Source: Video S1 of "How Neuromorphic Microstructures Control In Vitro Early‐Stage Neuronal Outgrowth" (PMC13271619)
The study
The authors print microscopic pillars shaped like dendritic spines (thin, stubby or mushroom) at three densities by two-photon polymerization, coat them with poly-L-lysine, and test how shape and density affect young neurons.

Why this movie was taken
It is one of nine live recordings, one per shape and density. Primary cortical neurons from 9-day chicken embryos are filmed in brightfield at 37°C during the first 24 h after seeding; there is no fluorescent marker. By its caption this is the high-density thin array (0.28 pillars/µm²). One field: four whole square pillar arrays, parts of others at the left edge, and flat surface between them. 73 frames; the interval is not stated (about 20 min if they span 24 h evenly). No clock or scale bar.

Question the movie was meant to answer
How do neurites and their growth cones behave over the first day on and around the pillars, in shape, length and direction?

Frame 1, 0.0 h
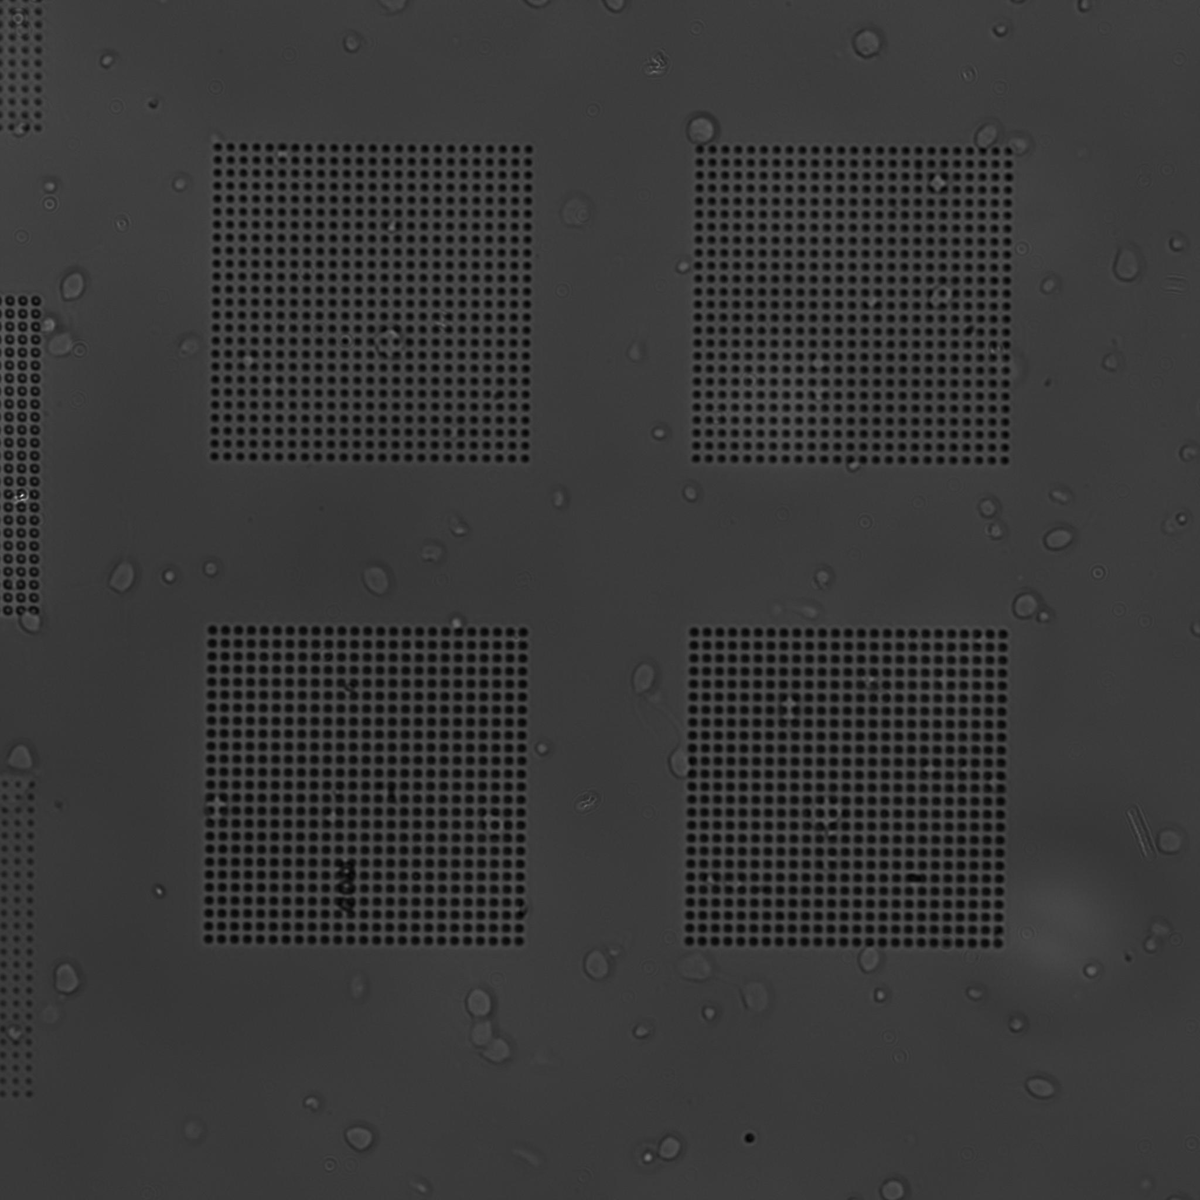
These are postmitotic cortical neurons from a 9-day chick embryo, stripped of their processes by dissociation and now rebuilding polarity from a bare soma. Normally such a cell sticks to polylysine through its negatively charged surface, extends lamellipodia and filopodia, then consolidates them into neurites. At each tip, a growth cone uses actin polymerization and adhesion to pull forward, while microtubules advance behind to stabilize the shaft. The pillars carry the same polylysine coat as the flat floor, so the test is mainly of topography: whether spine-like posts offer growth cones anchorage that changes their shape, speed or direction, with the flat lanes as an internal comparison.

Most somata are attached or settling, round to oval, and show no obvious process in this dark frame. Several have nevertheless already broken symmetry: the neuron left of the lower left array bears faint upward, downward and sideways threads, a neuron beside the lower right array is joined by two curved strands to a soma at the array's edge, and the pair just below that array is bridged. Outgrowth therefore began before filming, or some neurites survived dissociation. A few somata already sit among the pillars. Lane somata span two to three pillar spacings, roughly 4 to 6 µm at the stated density and small for these neurons. The spacing is nevertheless the finest of three seen across the study's recordings, so this is the dense class even if the stated number is doubtful.

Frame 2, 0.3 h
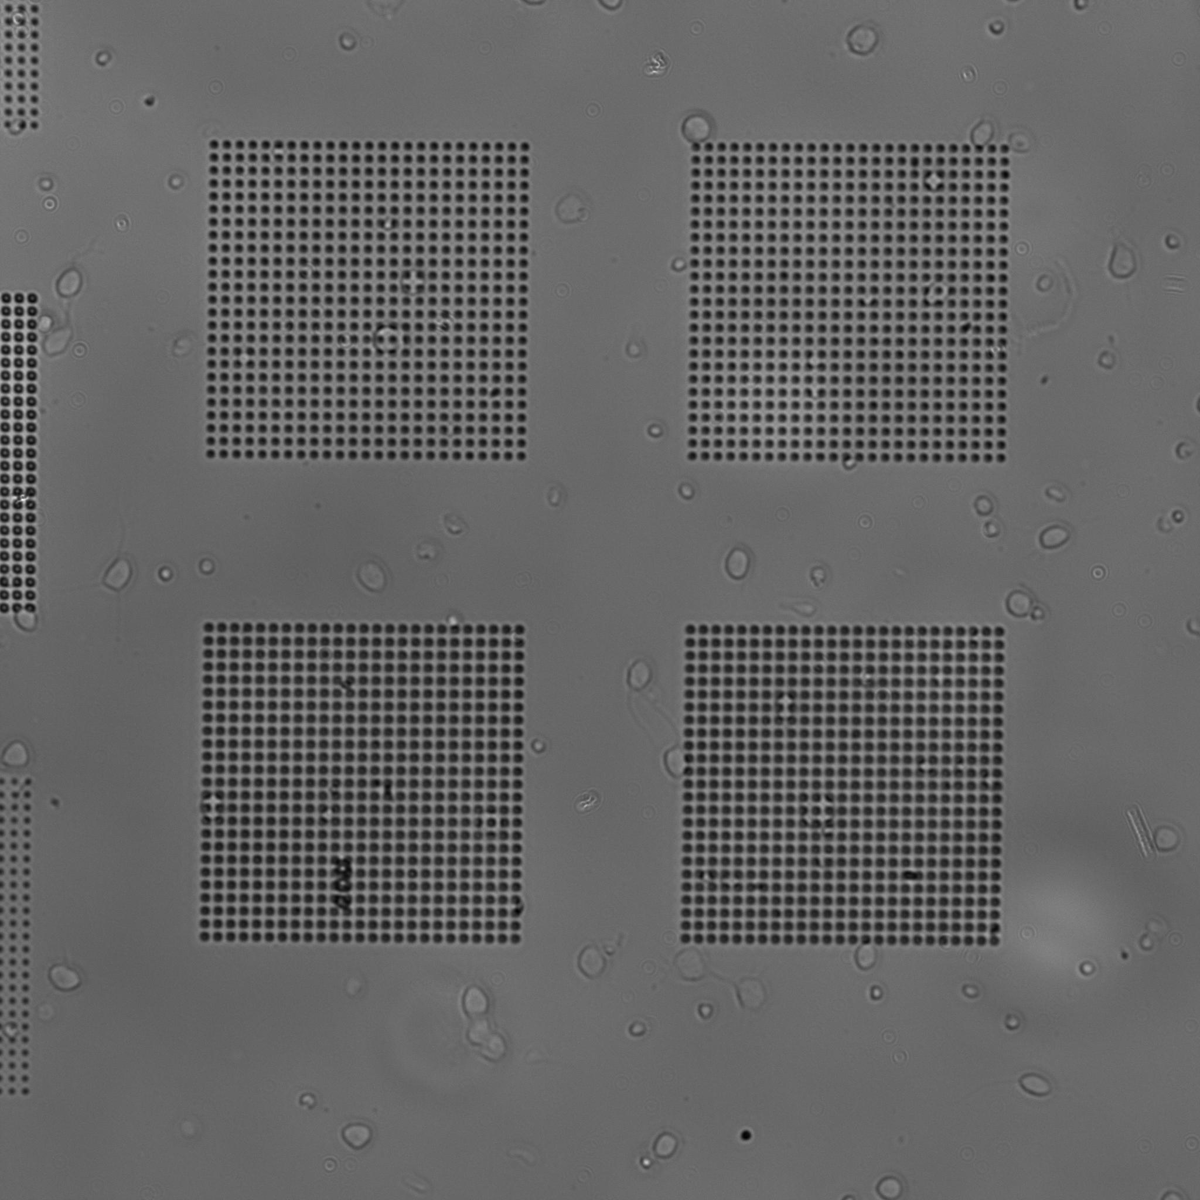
The neurons on the flat lanes have hardly changed in 20 min, but their thin neurites are now easier to see. The threads of the neuron left of the lower left array, the two strands joining a neuron to the soma at the lower right array's edge, and the bridge in the pair below that array all lie where faint traces already stood at 0 h. They are thus persistence in a brighter, better focused view, not a burst of growth. Known from other neurons, such processes form when microtubules invade actin-driven protrusions.

A new soma between the right-hand arrays has settled from the medium, so seeding continues. Right of the upper right array, a long, doubled arc around a small round body appears within one frame and joins no soma, so it is more likely a drifting strand than a neurite.

Outgrowth is not confined to the lanes. A soma at the left edge of the lower left array has a thin process running down between posts, and a faint thread leaves a soma inside the upper right array obliquely towards its right edge. So few cells cannot show a preference for or against pillars.

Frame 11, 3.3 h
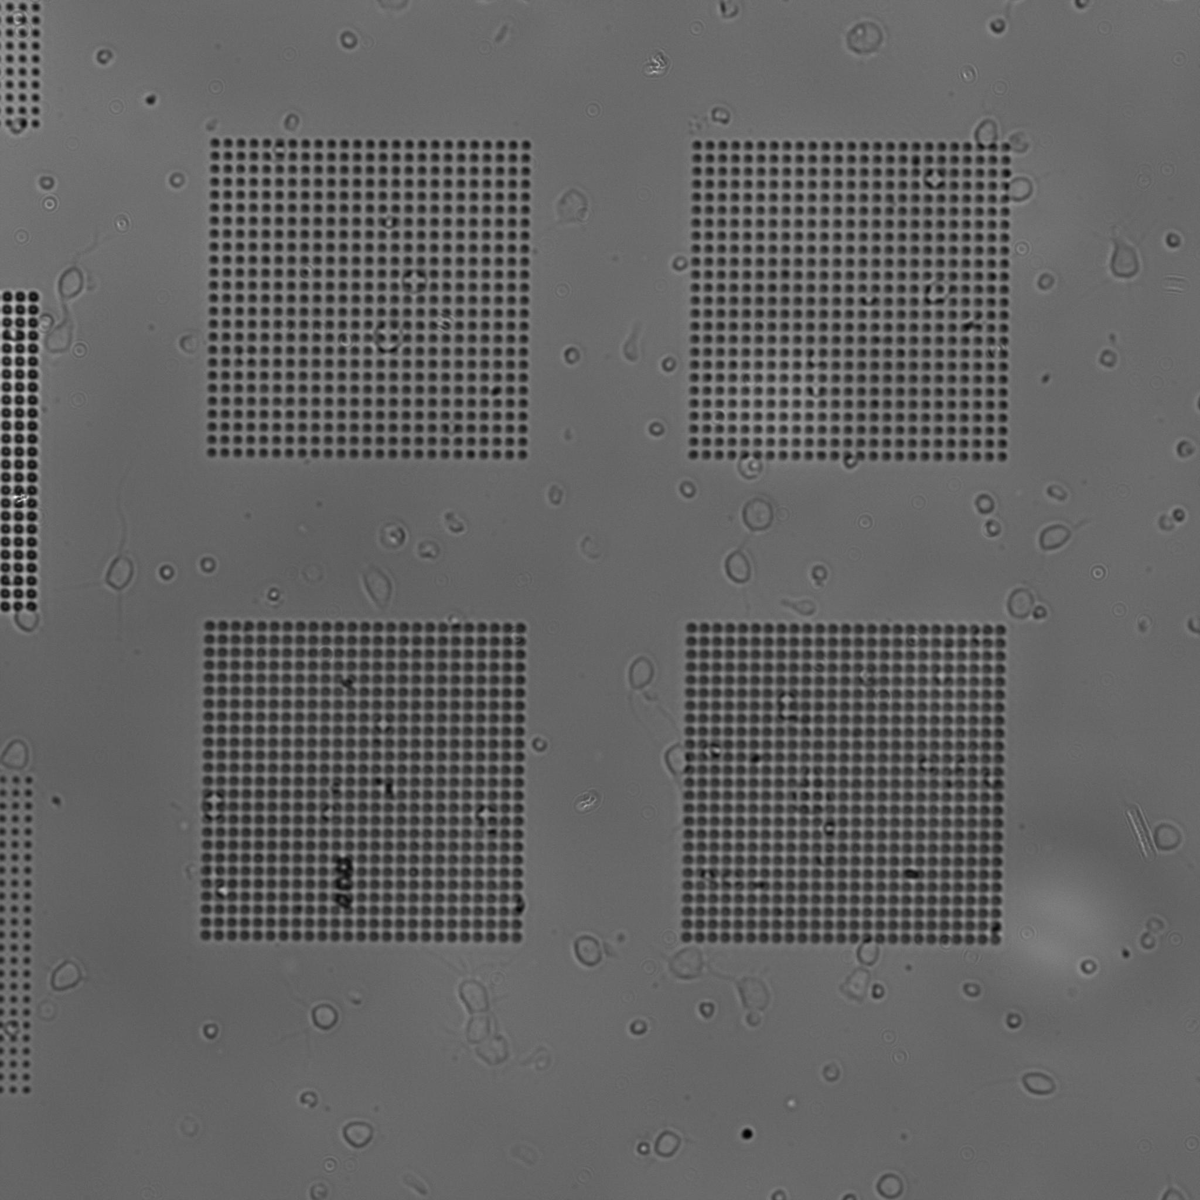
Neurons on the flat lanes are moving from attachment to early multipolarity, putting out several thin processes before any becomes the axon. The clearest case is a soma that landed below the lower left array between 1.3 and 1.7 h, already shows fine threads at 1.7 h and has longer ones by 3.3 h, so these were made here rather than surviving dissociation. The neighbouring cluster has fanned processes outward since about 0.7 h, some towards the array's bottom row, and the neuron left of that array has a longer upward neurite.

Adhesion is still selective: new cells have settled, including one at the upper right array's right edge, but the round soma at that array's upper left corner has left, probably because it was weakly attached. The drifting arc is gone.

Inside the lower right array, a soma lodged over several posts grows a thin process straight up a gap between columns. It is visible from about 2.0 h and meets a second, smaller soma by 3.3 h, while the lower cell tapers into it. A growth cone can therefore advance between posts, here along a column. A thread inside the upper right array instead runs obliquely across the posts, so following columns is not a rule.

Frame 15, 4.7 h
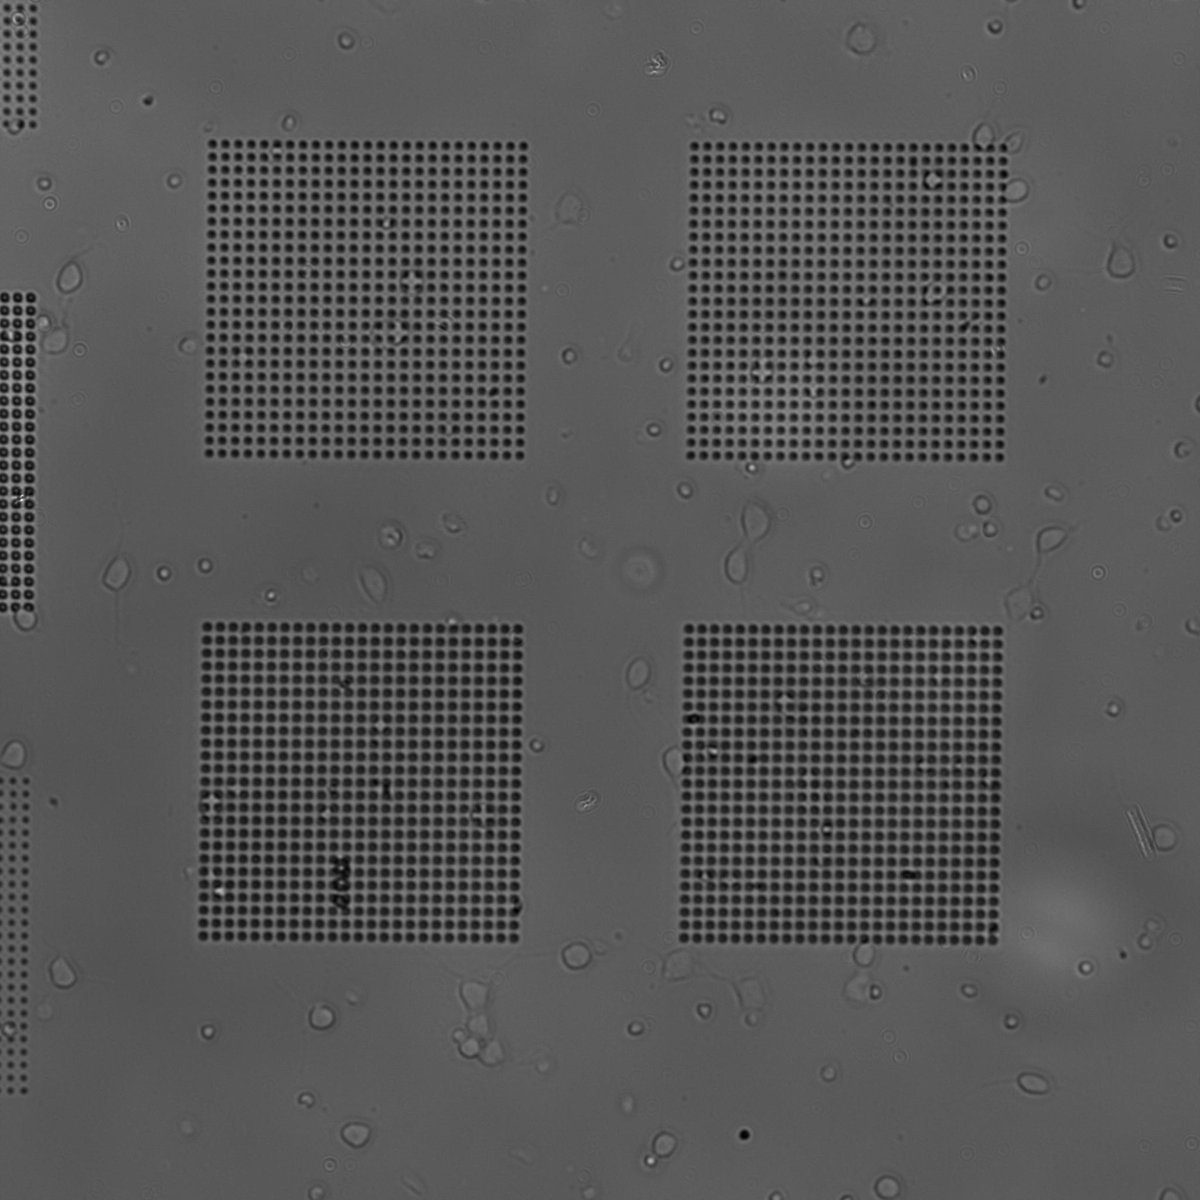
Neighbouring neurons on the flat lanes are now making or strengthening contacts. Above the lower right array, the upper soma of a close pair changes from round to teardrop-shaped as a strand between the two thickens into a tapered bridge by 4.7 h. Near that array's upper right corner, a round soma becomes angular and is joined by a thin process to the cell above it. Below the lower left array, a still round soma shows a fine thread reaching the neurite that fans from the neighbouring cluster. Actin-based protrusions probably adhered to the neighbour and were then pulled by actomyosin tension, which would explain the tapering; nothing here shows synapses.

The cluster still sends processes obliquely towards the pillars and has gained a round cell, while an out-of-focus body where the lanes cross, between the four arrays, is suspended and may settle or drift on. Several fine neurites have faded, including the strands beside the lower right array. Some may have retracted, but the softer focus could also hide them.

Inside the lower right array, the column-aligned process still joins the two lodged somata, so this connection lasts beyond an hour.

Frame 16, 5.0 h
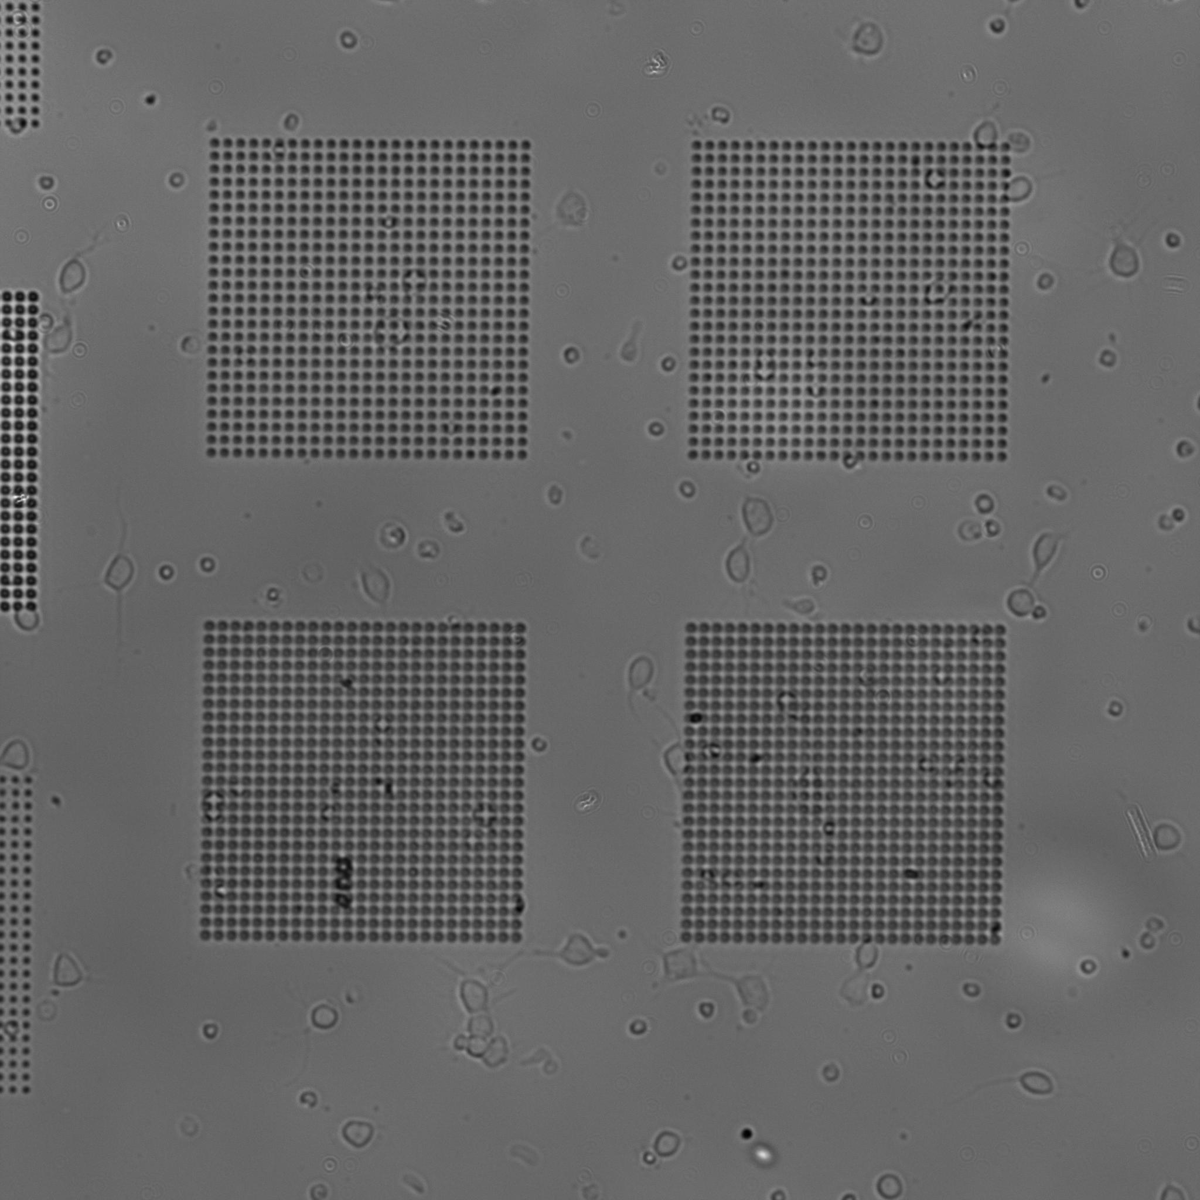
A neuron below the lower left array changes shape quickly. Its round soma becomes angular within about 20 min and tapers into the thread that already met the neighbouring cluster's neurite at 4.7 h, so contact came first and the soma was drawn out afterwards. Actomyosin tension along an adhering neurite would explain that order. On the other side sits a short, dark knob. It could be an early growth cone, but a small body has lain beside this soma since the first hour, so an attached fragment is as likely.

Contacts remain reversible: the angular soma near the lower right array's upper corner has rounded up while still tethered to its neighbour, and the teardrop-shaped cell of the close pair has relaxed, its bridge shortening.

The strand beside the lower right array is clear again, so its earlier fading was probably focus rather than retraction. Sharper focus also shows how neurites run among the pillars. The lower right array's two lodged somata are still linked along a column, and in the upper right array one neuron's oblique neurite now reaches the process that an edge neuron sends in between the posts.

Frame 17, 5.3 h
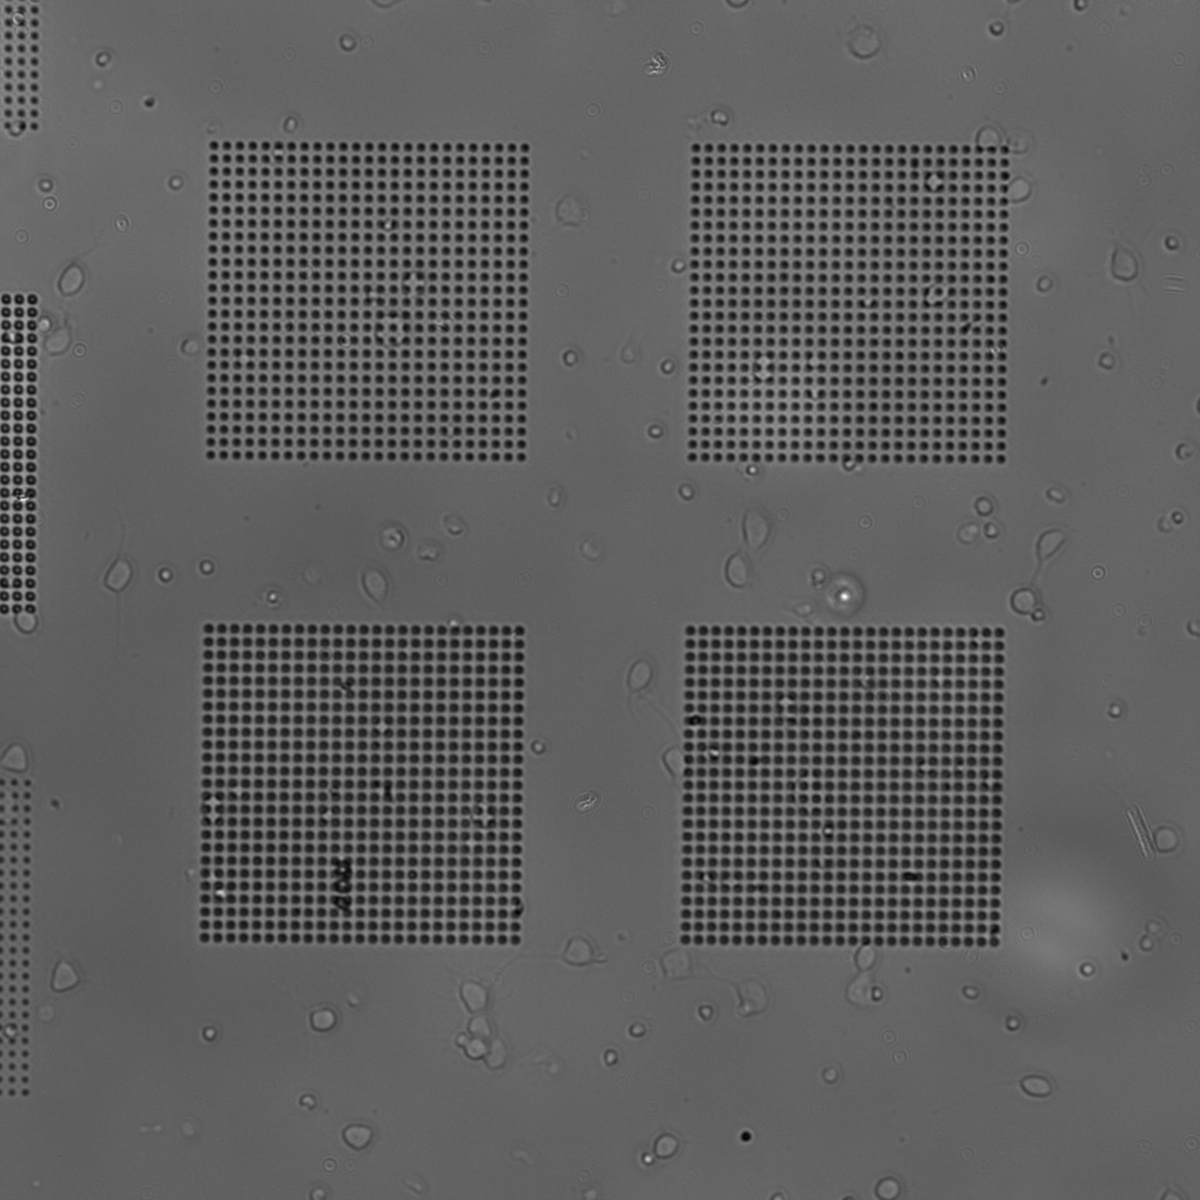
The neurons are remodelling existing contacts more than adding new ones. Below the lower left array, the recently angular neuron keeps its thin process, which traces continuously to the neighbouring cluster's neurite, strengthening the case for contact. The knob on its other side looks slender and apparently split, but the focal plane has shifted away from the floor, so this is not good evidence of a reorganizing growth cone.

Somata also shift along their links. In the close pair above the lower right array, the upper soma moves towards its partner and tapers again. Near that array's upper right corner, the upper cell instead moves away while the process between the two lengthens without breaking. Both movements probably reflect a balance between actomyosin tension and adhesion to the polylysine.

A bright, out-of-focus body above the lower right array may be another cell settling. Many fine neurites fade as the focus shifts, including the one linking the lodged somata inside the lower right array, so they cannot be scored as retractions.

